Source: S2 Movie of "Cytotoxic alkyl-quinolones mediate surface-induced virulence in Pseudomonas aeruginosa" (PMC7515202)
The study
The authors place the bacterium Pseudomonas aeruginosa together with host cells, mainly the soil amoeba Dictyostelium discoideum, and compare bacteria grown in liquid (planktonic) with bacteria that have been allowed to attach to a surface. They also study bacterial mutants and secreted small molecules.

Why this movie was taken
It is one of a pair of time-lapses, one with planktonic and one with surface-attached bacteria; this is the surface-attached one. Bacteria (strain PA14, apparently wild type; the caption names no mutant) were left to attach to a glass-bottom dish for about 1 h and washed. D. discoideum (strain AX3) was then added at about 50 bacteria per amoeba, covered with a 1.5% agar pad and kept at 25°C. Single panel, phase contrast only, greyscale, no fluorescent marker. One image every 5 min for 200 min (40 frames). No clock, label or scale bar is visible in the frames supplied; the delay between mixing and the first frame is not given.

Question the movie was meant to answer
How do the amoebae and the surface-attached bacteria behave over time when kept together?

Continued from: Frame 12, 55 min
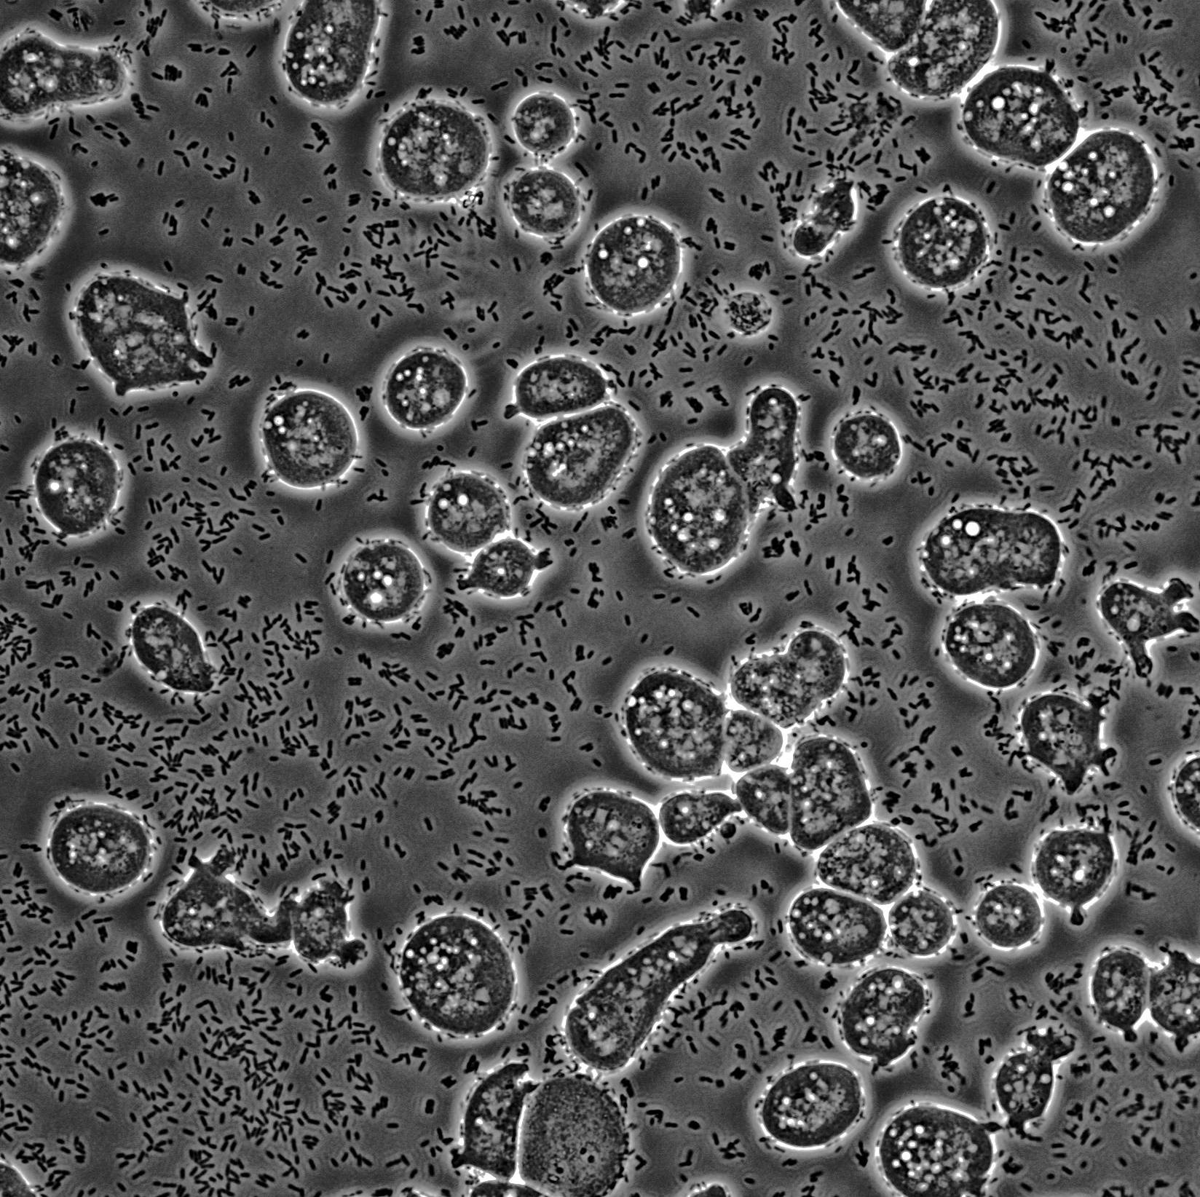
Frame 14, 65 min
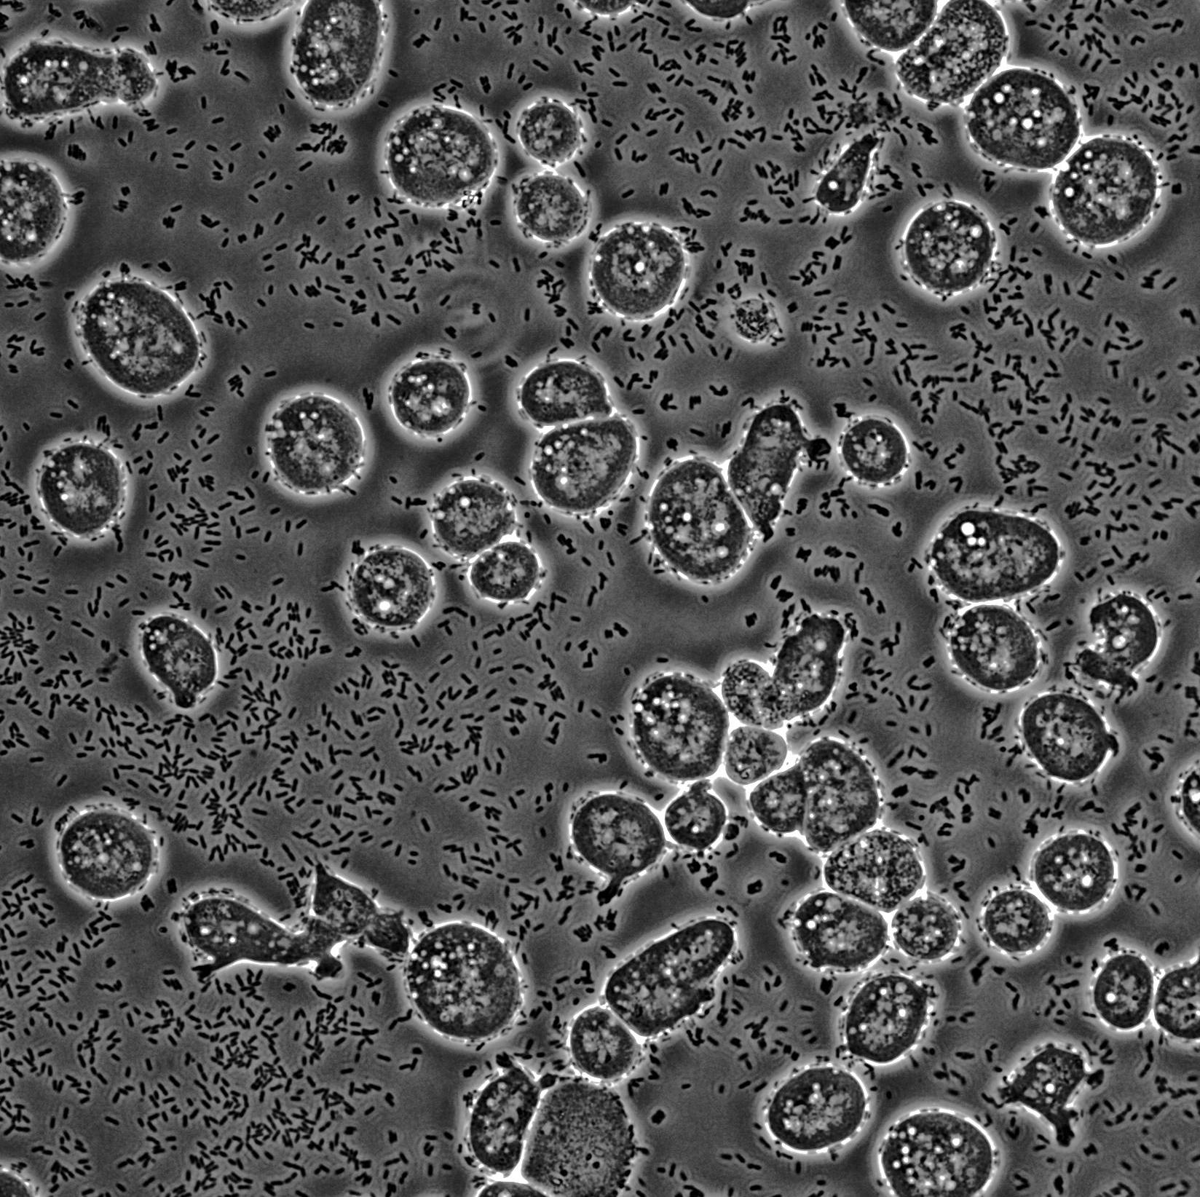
The shift toward rounding continues, and a few amoebae now show a possible early sign of injury. In the lower central cluster, the upper cell of the trio has become coarsely speckled as its pale vacuoles lose definition, and a small cell above the trio and one at upper right look similar. Neighbours in the same plane stay crisp, so focus alone is unlikely. Organelle damage would fit, but local flattening, or rods lying on the cell's upper surface, could look similar, and none of these cells has lysed.

The large ragged cell at far left has become a smooth oval, and several cells at right have withdrawn their corners or tails. Actin-driven activity persists elsewhere: the lower-left pair has stretched to touch a large round neighbour, and the right-edge cell has curled around a deep notch.

The stretched cell absorbs its terminal knob, shortens to an oval and draws back from the small round cell its blunt end had pressed on. That small cell was a separate neighbour at 35 min, so the pair parts after a close contact and no division has happened; the larger cell's contraction shows that some cortices still work. Rods remain abundant, without clear clearing.

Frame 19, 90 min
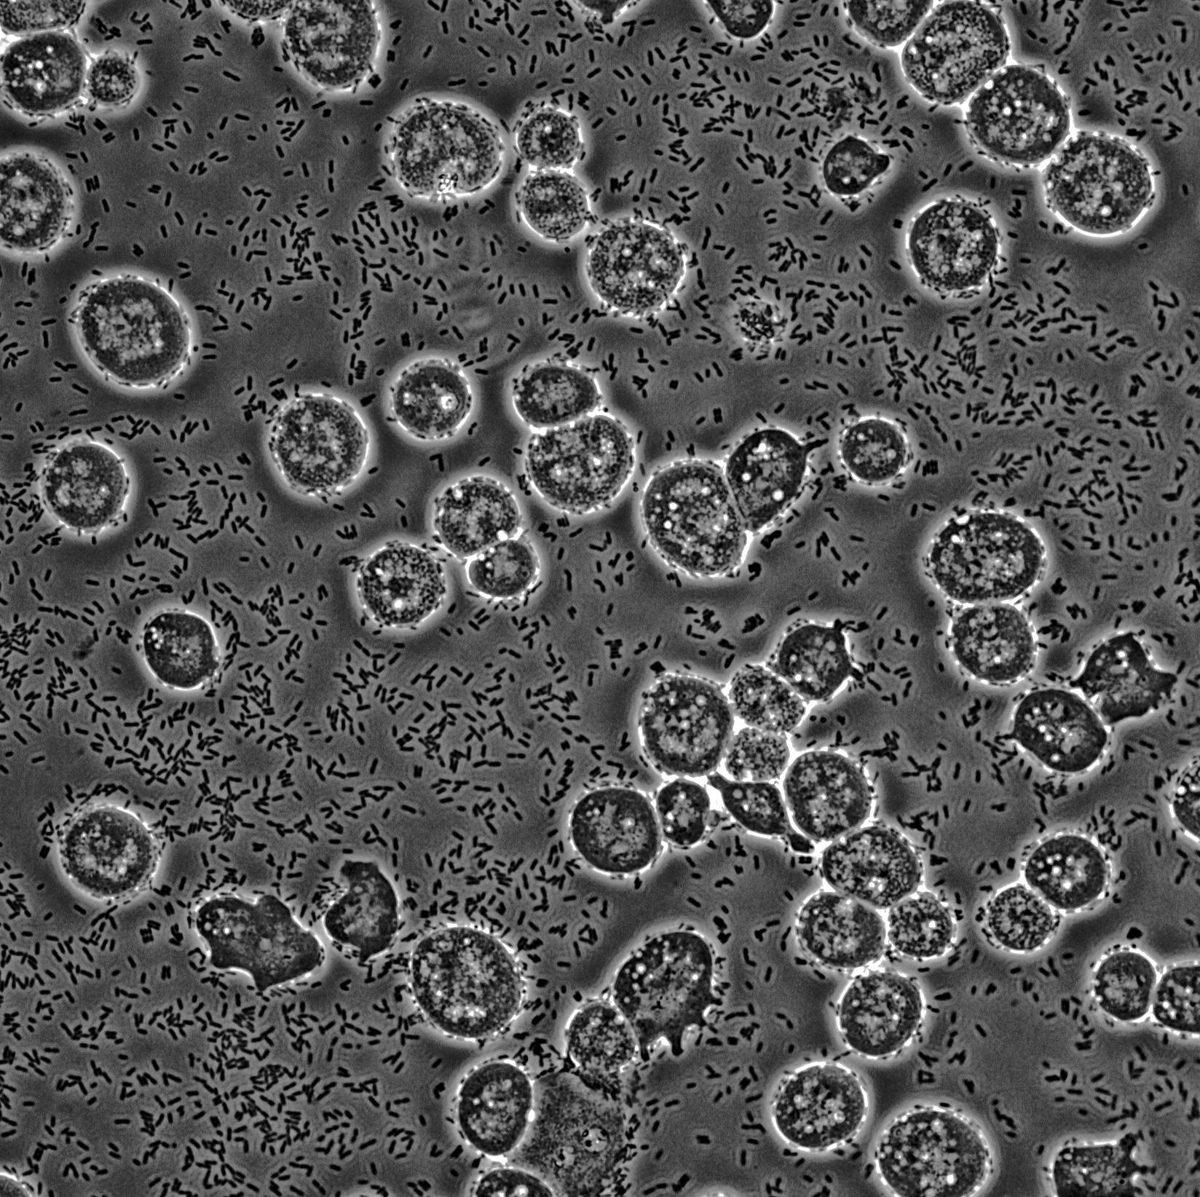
Injury now looks more likely than a simple pause: more amoebae have rounded up, and the coarse speckling has spread. The whole trio in the lower central cluster, two small cells above it, one of the pair to its right and several upper-centre cells have lost the clear contrast between vacuoles and cytoplasm. Damaged or swollen organelles probably underlie this, perhaps through secreted toxins, though flattening or surface rods could contribute; most borders remain intact.

The textureless amoeba does not simply burst. Between 75 and 80 min its upper margin slackens and a pale sheet spreads toward a neighbour, as a torn or loosened cortex would allow. Most of the body keeps its outline, and clear compartments swell around two rod-sized dark inclusions it already carried. They could be bacteria in enlarging vacuoles, but phase contrast cannot prove it.

Some cells keep working cortices. The lower-left pair separates while both stay lobed, the right-edge cell remains spiky, and a small cluster cell grows a tail, then stretches between neighbours. At upper left, the large cell rounds and draws away from the small, speckled neighbour it had pressed on, so this is separation of two existing cells. Rods remain abundant, without clear grazing.

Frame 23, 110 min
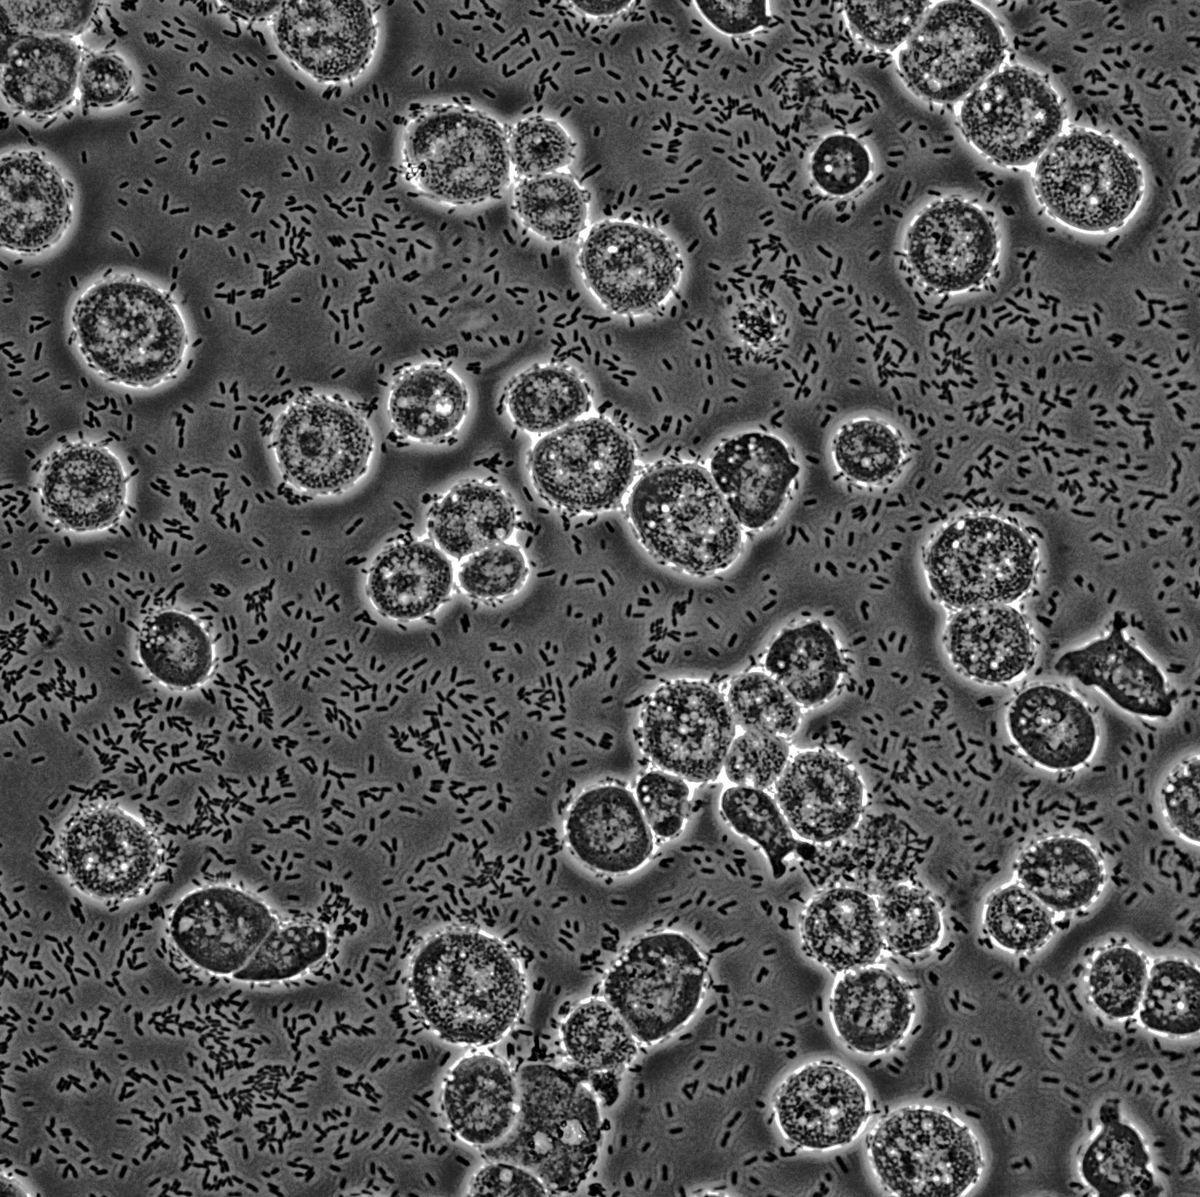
The first clear killing of a previously well-bounded amoeba now follows the speckling. In the lower central cluster, the uppermost trio cell, speckled since about 60 to 65 min, keeps a sharp border through 105 min but is a granular ghost by 110 min. Slow internal damage thus preceded membrane rupture within one 5-min interval, while its touching neighbours stayed bounded. Bacterial toxins could weaken the membrane until it fails, but this movie cannot identify the agent.

Speckling has deepened in many rounded cells, and motility is shrinking to a minority: the small upper-right cell becomes a disc by 100 min, and the large lower-central cell loses its spikes. The lower-left pair meets again, pressing together along a flat boundary as both smooth out. The right-edge cell still stretches and throws out prongs, so susceptibility varies.

The textureless amoeba turns darker and its edge sharpens, while the two clear compartments around its dark inclusions grow larger. The inclusions can be followed throughout, so this is the same body and not a neighbour spread over it; it may be pulling together again or slowly degenerating. Rods remain abundant.

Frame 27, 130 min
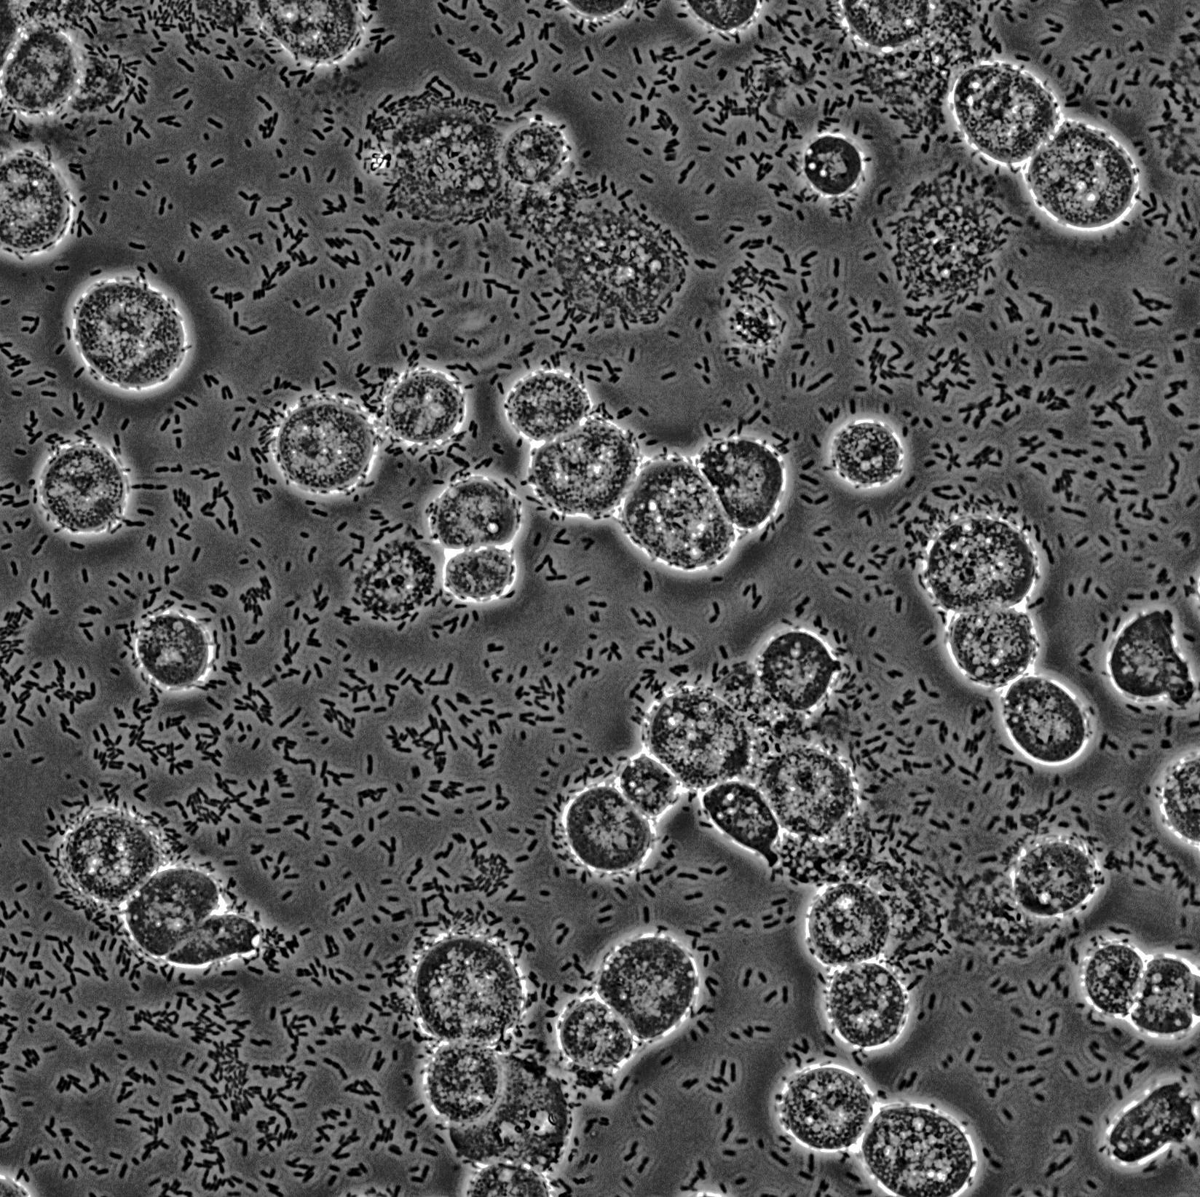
The amoebae have moved from injury into a wave of death: about eleven lose their bright border and collapse into granular ghosts in 20 min, against one clear case before. Losses accelerate, from one in the upper-right chain by 115 min to about six between 125 and 130 min. That last step takes three of the four touching upper-centre cells together, and both small cells inside the central cluster. Most victims were already rounded and speckled, so internal damage probably builds slowly until the membrane fails abruptly. A shared toxin dose could explain the near-simultaneous deaths, and lysing neighbours might add harm, but the isolated upper-right cell also dies, so contact between amoebae is not required.

The ghosts stay in place, studded with rods and granules; some rods may have been on the amoeba's surface or inside it. Several dark, less-speckled cells resist: the right-edge cell keeps reshaping, and the lower-left pair moves against a round neighbour. This retained motility fits less injury, although even the right-edge cell is now more compact.

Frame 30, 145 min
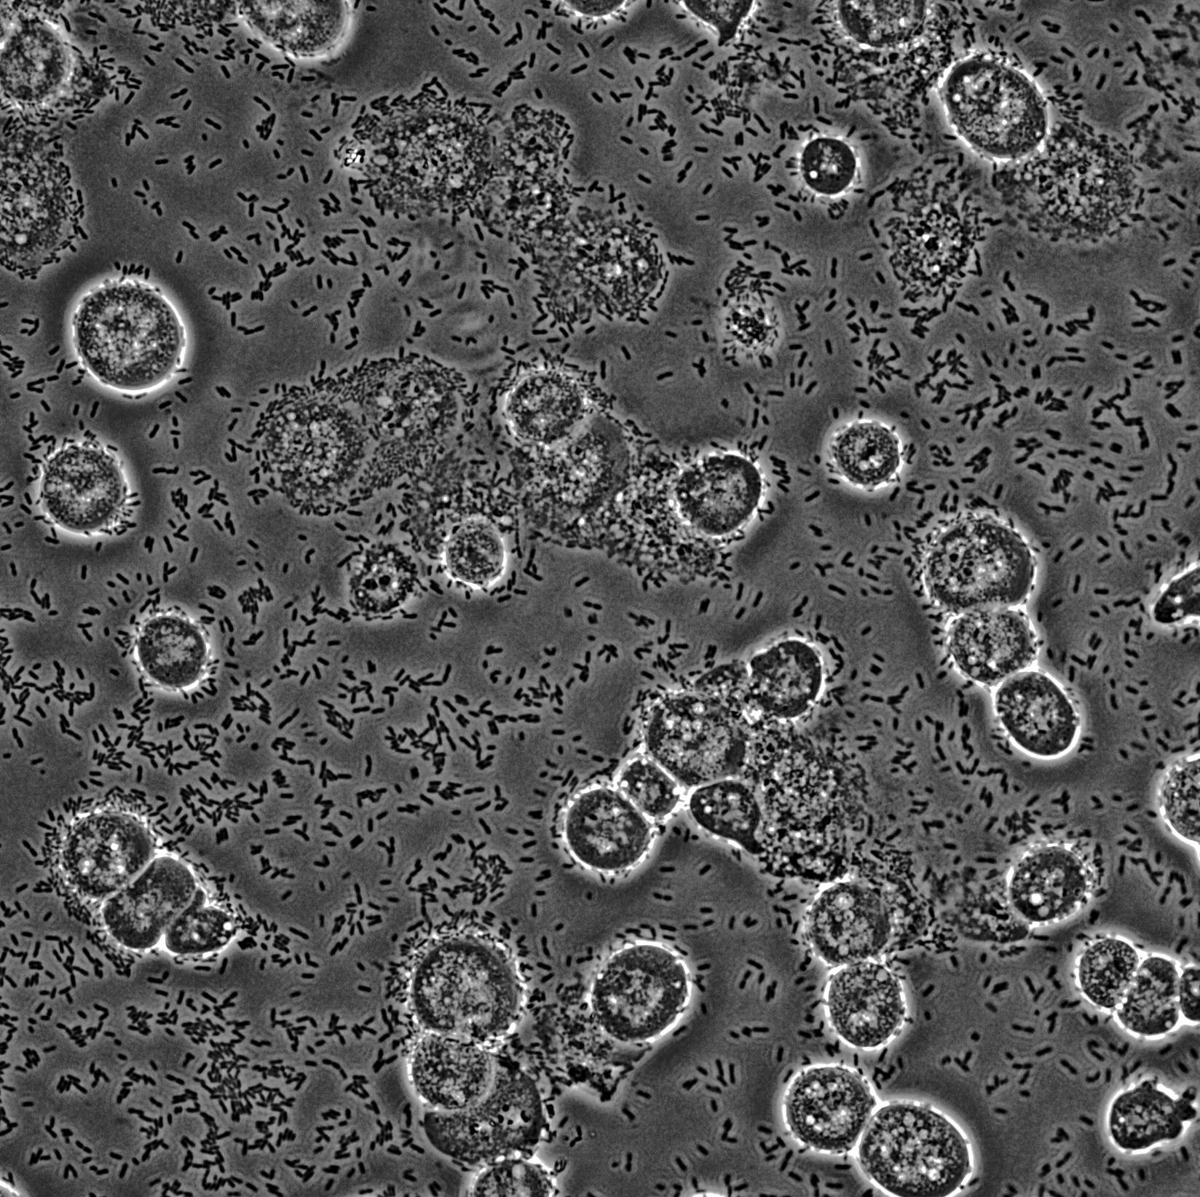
The death wave continues: about ten more amoebae become granular ghosts in 15 min. Three rupture by 135 min, one at upper right by 140 min, then about six in the next 5 min. Most were already rounded and speckled, so membrane failure still looks like the abrupt end of slow internal injury.

Neighbours do not share one fate. In the central chain of four, the third cell ruptures by 135 min and the second only by 145 min, while the two end cells stay bounded. The pair just left of the chain goes within the same 5 min. This fits similar toxin exposure with different susceptibility better than simple spread by contact, although added harm from lysis remains possible.

Where a partner ruptures, the surviving cell's flattened side rounds out, so its cortex still holds tension; this need not be motility. A few darker cells remain motile: the right-edge cell stretches and largely leaves the field, and the lower-right one remodels its prongs. Rods remain abundant, without clear uptake.

